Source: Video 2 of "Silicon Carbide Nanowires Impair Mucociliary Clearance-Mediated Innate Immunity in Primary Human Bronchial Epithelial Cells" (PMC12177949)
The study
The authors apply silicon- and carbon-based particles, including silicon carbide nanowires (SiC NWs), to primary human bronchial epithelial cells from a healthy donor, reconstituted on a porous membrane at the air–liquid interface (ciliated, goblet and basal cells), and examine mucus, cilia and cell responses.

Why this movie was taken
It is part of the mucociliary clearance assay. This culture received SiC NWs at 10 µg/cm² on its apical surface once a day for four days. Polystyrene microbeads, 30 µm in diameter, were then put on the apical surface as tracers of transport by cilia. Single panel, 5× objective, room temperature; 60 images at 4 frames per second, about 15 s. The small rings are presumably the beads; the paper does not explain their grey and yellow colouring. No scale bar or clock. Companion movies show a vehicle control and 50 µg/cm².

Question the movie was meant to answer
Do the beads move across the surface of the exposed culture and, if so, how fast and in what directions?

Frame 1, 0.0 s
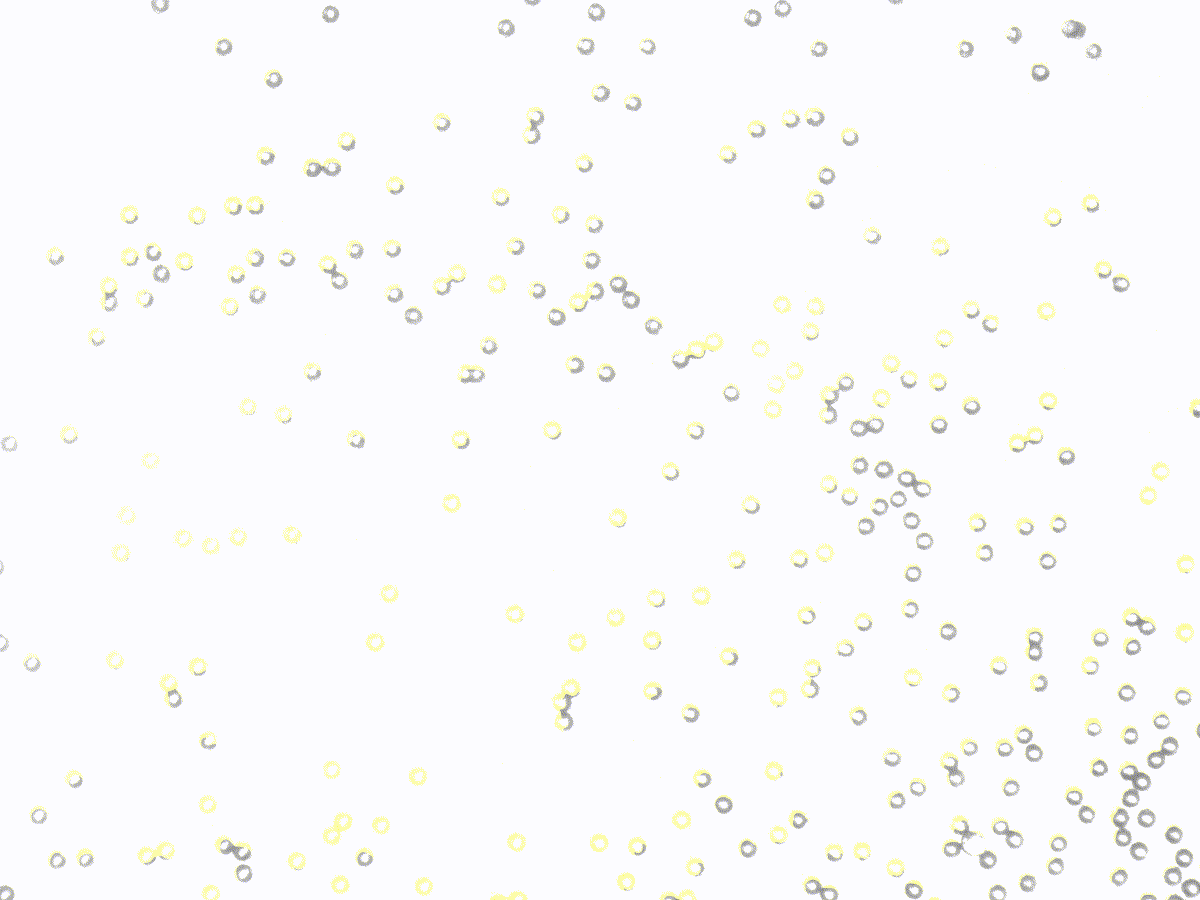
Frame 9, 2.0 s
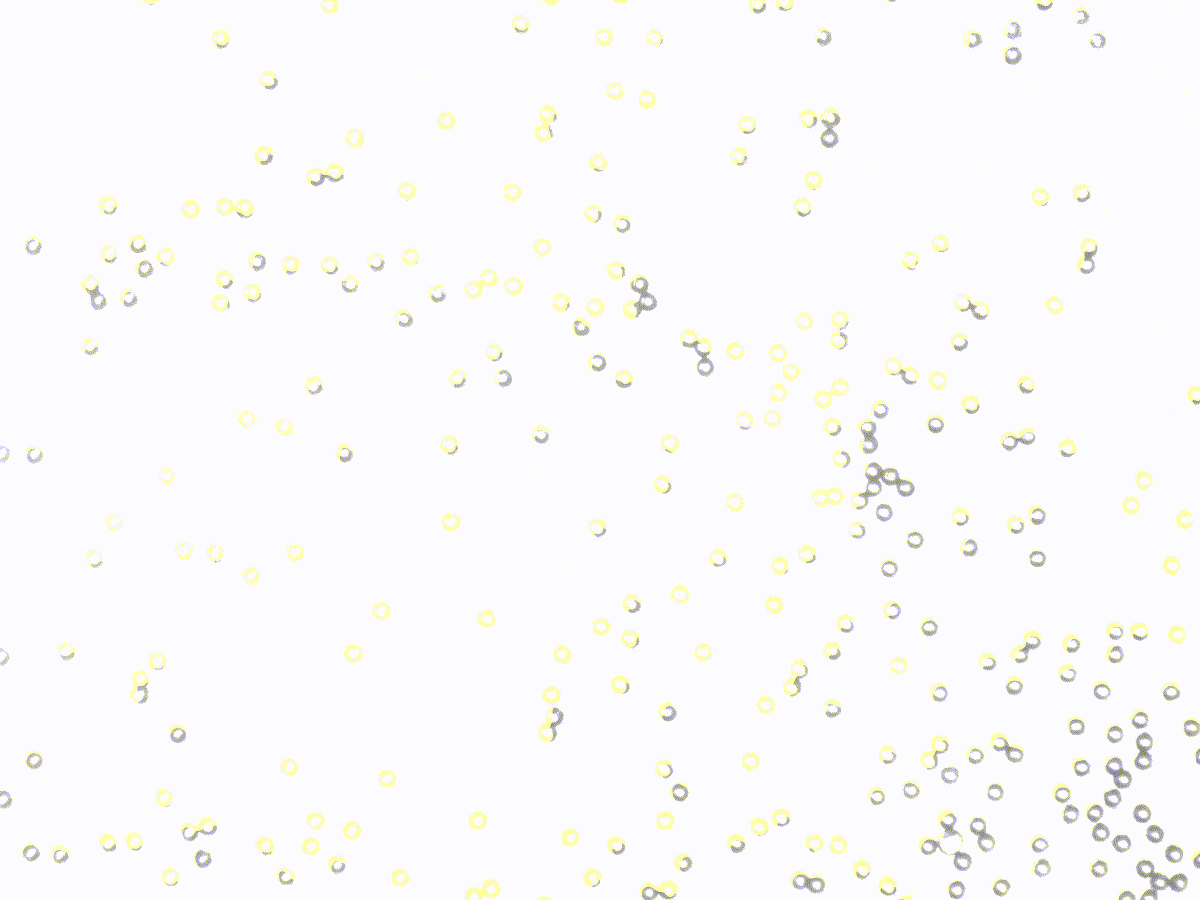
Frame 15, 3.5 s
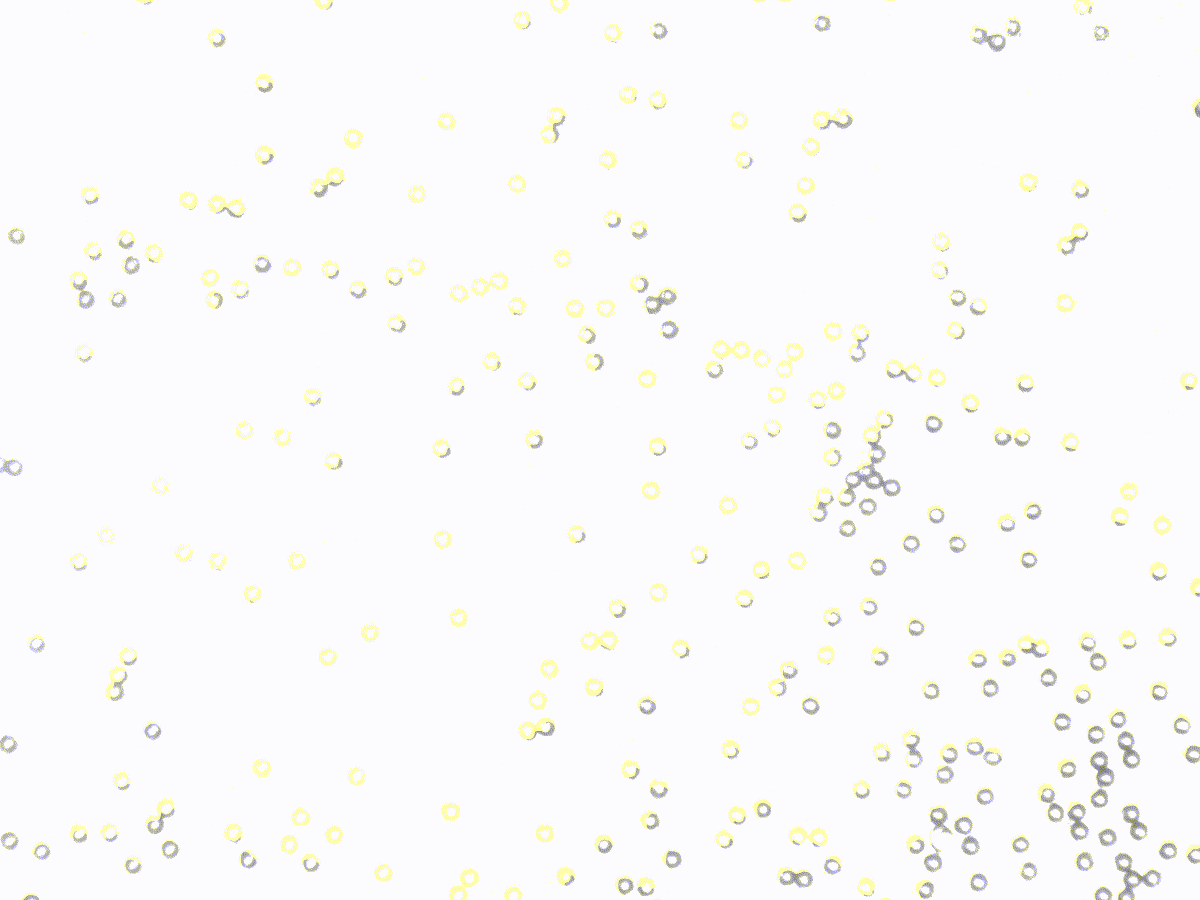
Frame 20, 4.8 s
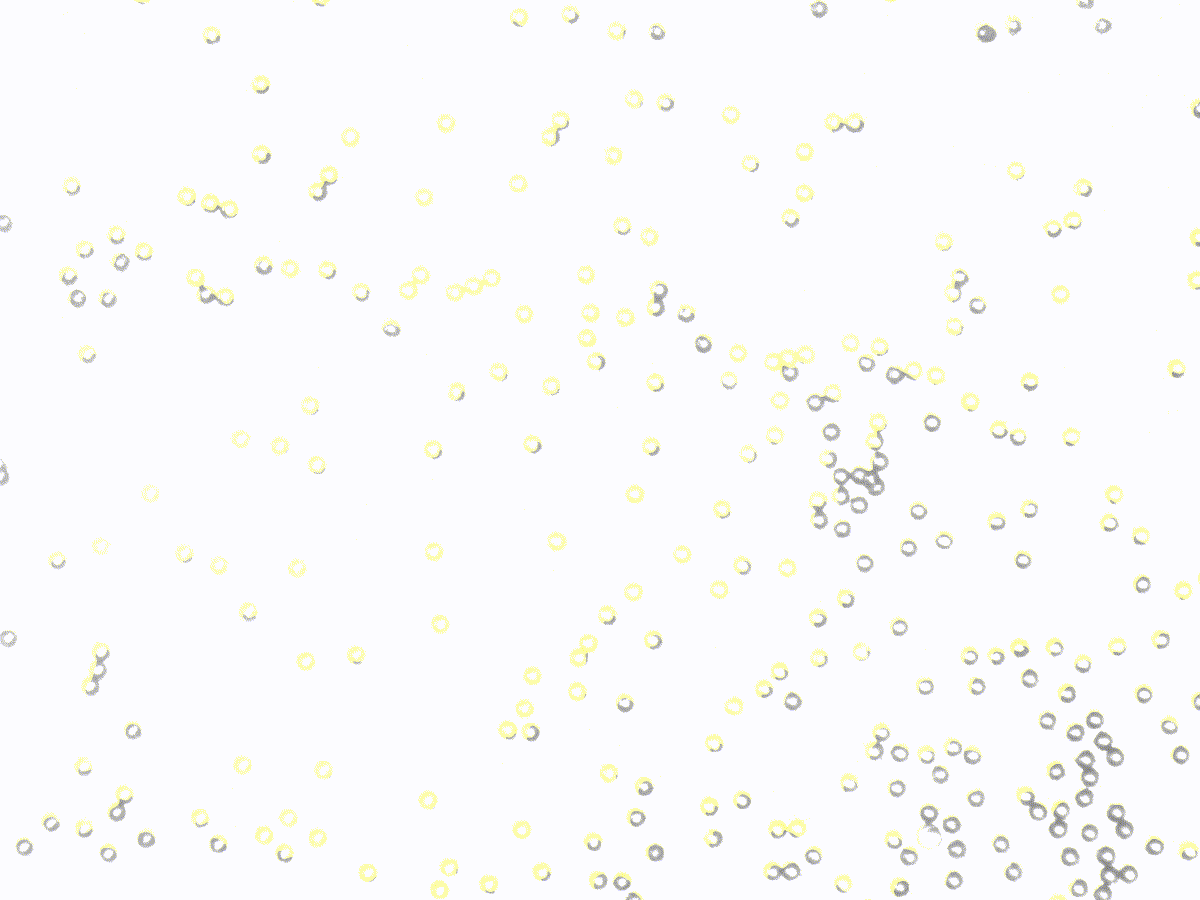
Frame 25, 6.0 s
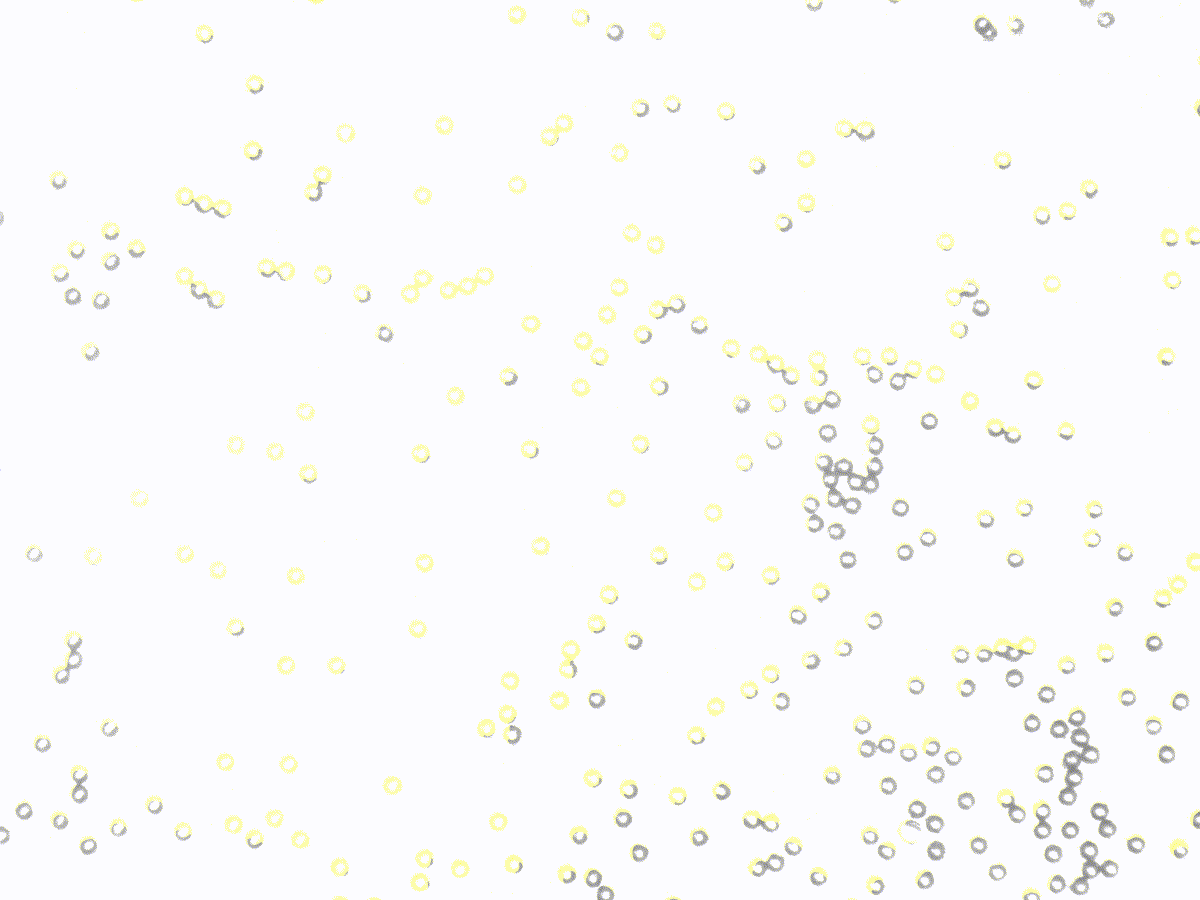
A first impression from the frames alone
Leftward transport more than doubles at fixed places within 15 s. Seen in frames: by the tracked speeds in the notes, beads in the lower half go from about 17-19 to 45 µm/s and level off near 13 s, while the upper half changes little overall. Different beads crossing the same place at different times differ in speed, so this is not only beads drifting into a faster lane. Established: cilia anchored in an epithelium do not realign over seconds, although beat frequency and mucus rheology can change faster. Inference: this could be recovery of beat frequency or mucus fluidity after the disturbance of adding beads, mucus loosening once it starts to shear, or a flow imposed at bead addition settling. If the first two apply, a clearance speed taken from one 15 s clip of a dosed culture depends on when it was taken. The notes put the control's rise at only about 20%.

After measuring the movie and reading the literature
Bead stream about doubles speed in 15 s
In one recording of an airway culture taken to be nanowire-dosed, tracer beads in the lower half of the view became about twice as fast within 15 seconds, even when different beads crossed the same place (61 of 65 places faster, 43 more than doubled); the cause is untested, and the untreated culture also sped up, by about 1.2-fold.

The cause of this speed-up is untested. No beat frequency, cilia-arrested insert, known delay after bead addition or repeat clip is available, so what follows separates what is seen from what is guessed.

Seen: in the culture taken to have received 10 µg/cm² nanowires, beads in the lower half of the field flow leftward and accelerate through the 15 s, from 2.54 to 6.70 px/frame (ratio 2.34, 2.17-2.54), about 16 to 43 µm/s on a bead-contact scale. The rise belongs to places: with different beads early and late, 61 of 65 lower-half cells are faster and 43 more than doubled. With a later and stricter early window, 63 of 66 are faster and 33 more than doubled. Tile correlation without tracking agrees. The upper half does not speed up (13 of 33 cells), which excludes a changing frame rate; its direction changes as an early rightward return flow fades. The levelling off near 13 s holds only in the bottom strip.

The control also accelerates: 101 of 125 cells faster, median 1.20, none doubled, at a third to a half of the absolute rate. The 50 µg/cm² culture barely moves and does not change (98 of 180 cells, ratio 1.05). One clip per condition cannot attribute the larger rise to nanowires.

Guessed: a wide liquid flow still developing after bead addition is my leading explanation (0.4). Beads pass over one another, so the liquid is probably at least two beads deep, and the change in pattern extends beyond the stream. Two results count against it or fail to help: imposed flow should decay, and ring darkening, which I first took as a sign of a changing liquid surface, is unrelated to where speed rises (rho 0.13, p=0.23). A beat-frequency response is a serious rival, since in mouse nasal cultures it is maximal 15 s after disturbance, and so is mucus loosening. Beads settling is weaker: ring width is constant and darkness does not predict speed. Realignment of cilia is too slow by published rates.

The paper plots only mean velocities and calls this clip slow and nonunidirectional. Its 10 µg/cm² mean, about 23 µm/s, not significant, lies between the early and late lower-half speeds here. What can be claimed is narrow: in this one clip, and mildly in the control clip, measured clearance depends on when within the recording it is measured. Transients after handling are known for beat frequency; left as new is a same-place rise in bead speed inside a routine clearance clip.

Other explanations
1. Beat frequency rising after disturbance (about 0.2). For: an air puff or ATP raises beat frequency in mouse nasal cultures, maximal at 15 s (PMC5532211). Against: a two-fold rise looks large for frequency alone (inference); does not by itself explain the upper half changing direction without speeding up. Untested: cilia not visible.
2. Mucus loosening or diluting once sheared (about 0.2). For: slow start, sharp boundary between moving and nearly still zones. Against: control also rises; neighbouring beads differ in speed by the same amount throughout (medians 0.8-1.3 px/frame). Untested: no rheology.
3. Beads settling toward faster liquid near the cilia (about 0.1). For: 30 µm polystyrene sinks fast in water (estimate); speed falls with height above cilia (PMC5510807); beads overlap; rings darken. Against: ring radius and width constant, peak darkness up only 7-10%; darkness does not predict speed among neighbours (rho -0.07) nor where speed rises.
4. Frame rate, stage drift, tracking bias (<0.03). Against: upper half slows; different-bead cells; tile correlation; moved early window.
5. Cilia realigning (<0.02). Published limit 35-40° in 24 h (PMC7242329).
Remainder: none of these.

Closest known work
Nearest: PMC5532211 (opened): disturbance raises beat frequency, maximal at 15 s, in mouse nasal cultures. Left as new: a within-clip, same-place rise in bead speed in a human culture; frequency was not measured here.
PMC13672628 (opened): temporary rise in beat frequency and mucus thinning after washing human cultures, recordings made 24-48 h later. Same: handling transient. Differs: no bead speed within a clip.
PMC4975472 (opened): simulated start-up of swirling mucus; flux rises to steady state, non-monotone if viscoelastic. Simulation only.
PMC6174573 (opened): same 30 µm beads in MucilAir, in 30 µl, 30 s movies at 15 and 60 min; mean speeds only.
PMC5799192 and PMC7242329, opened: mucus swirls; slow realignment.
PMC5510807 (opened): bead speed against height.
PMC12030231 (opened): porcine assay, 30 s recordings; no within-clip change in the passages read.

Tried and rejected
Faster lanes: rejected by different-bead cells. Frame timing: no duplicates or drift; the control's first interval gives about 25% larger displacement than later ones (9.4 against 7.5 px), so frame 1 there may be mistimed, and the control tracker's steep rise in the first 2 s is start-up bias; moving the early window to frames 8-17 reduces ratios to 2.01 (main lower) and 1.15 (control). Stage drift: rejected, velocity changes differ between bands. Liquid-surface or height change read from ring darkness: darkening is real but unrelated to speed or its rise. Large focus change: not found. Linear, saturating and exponential fits are close (residuals 0.80, 0.84, 0.97), so no time constant. Eight searches found no report of bead speed changing within a clip; they match titles and abstracts only.

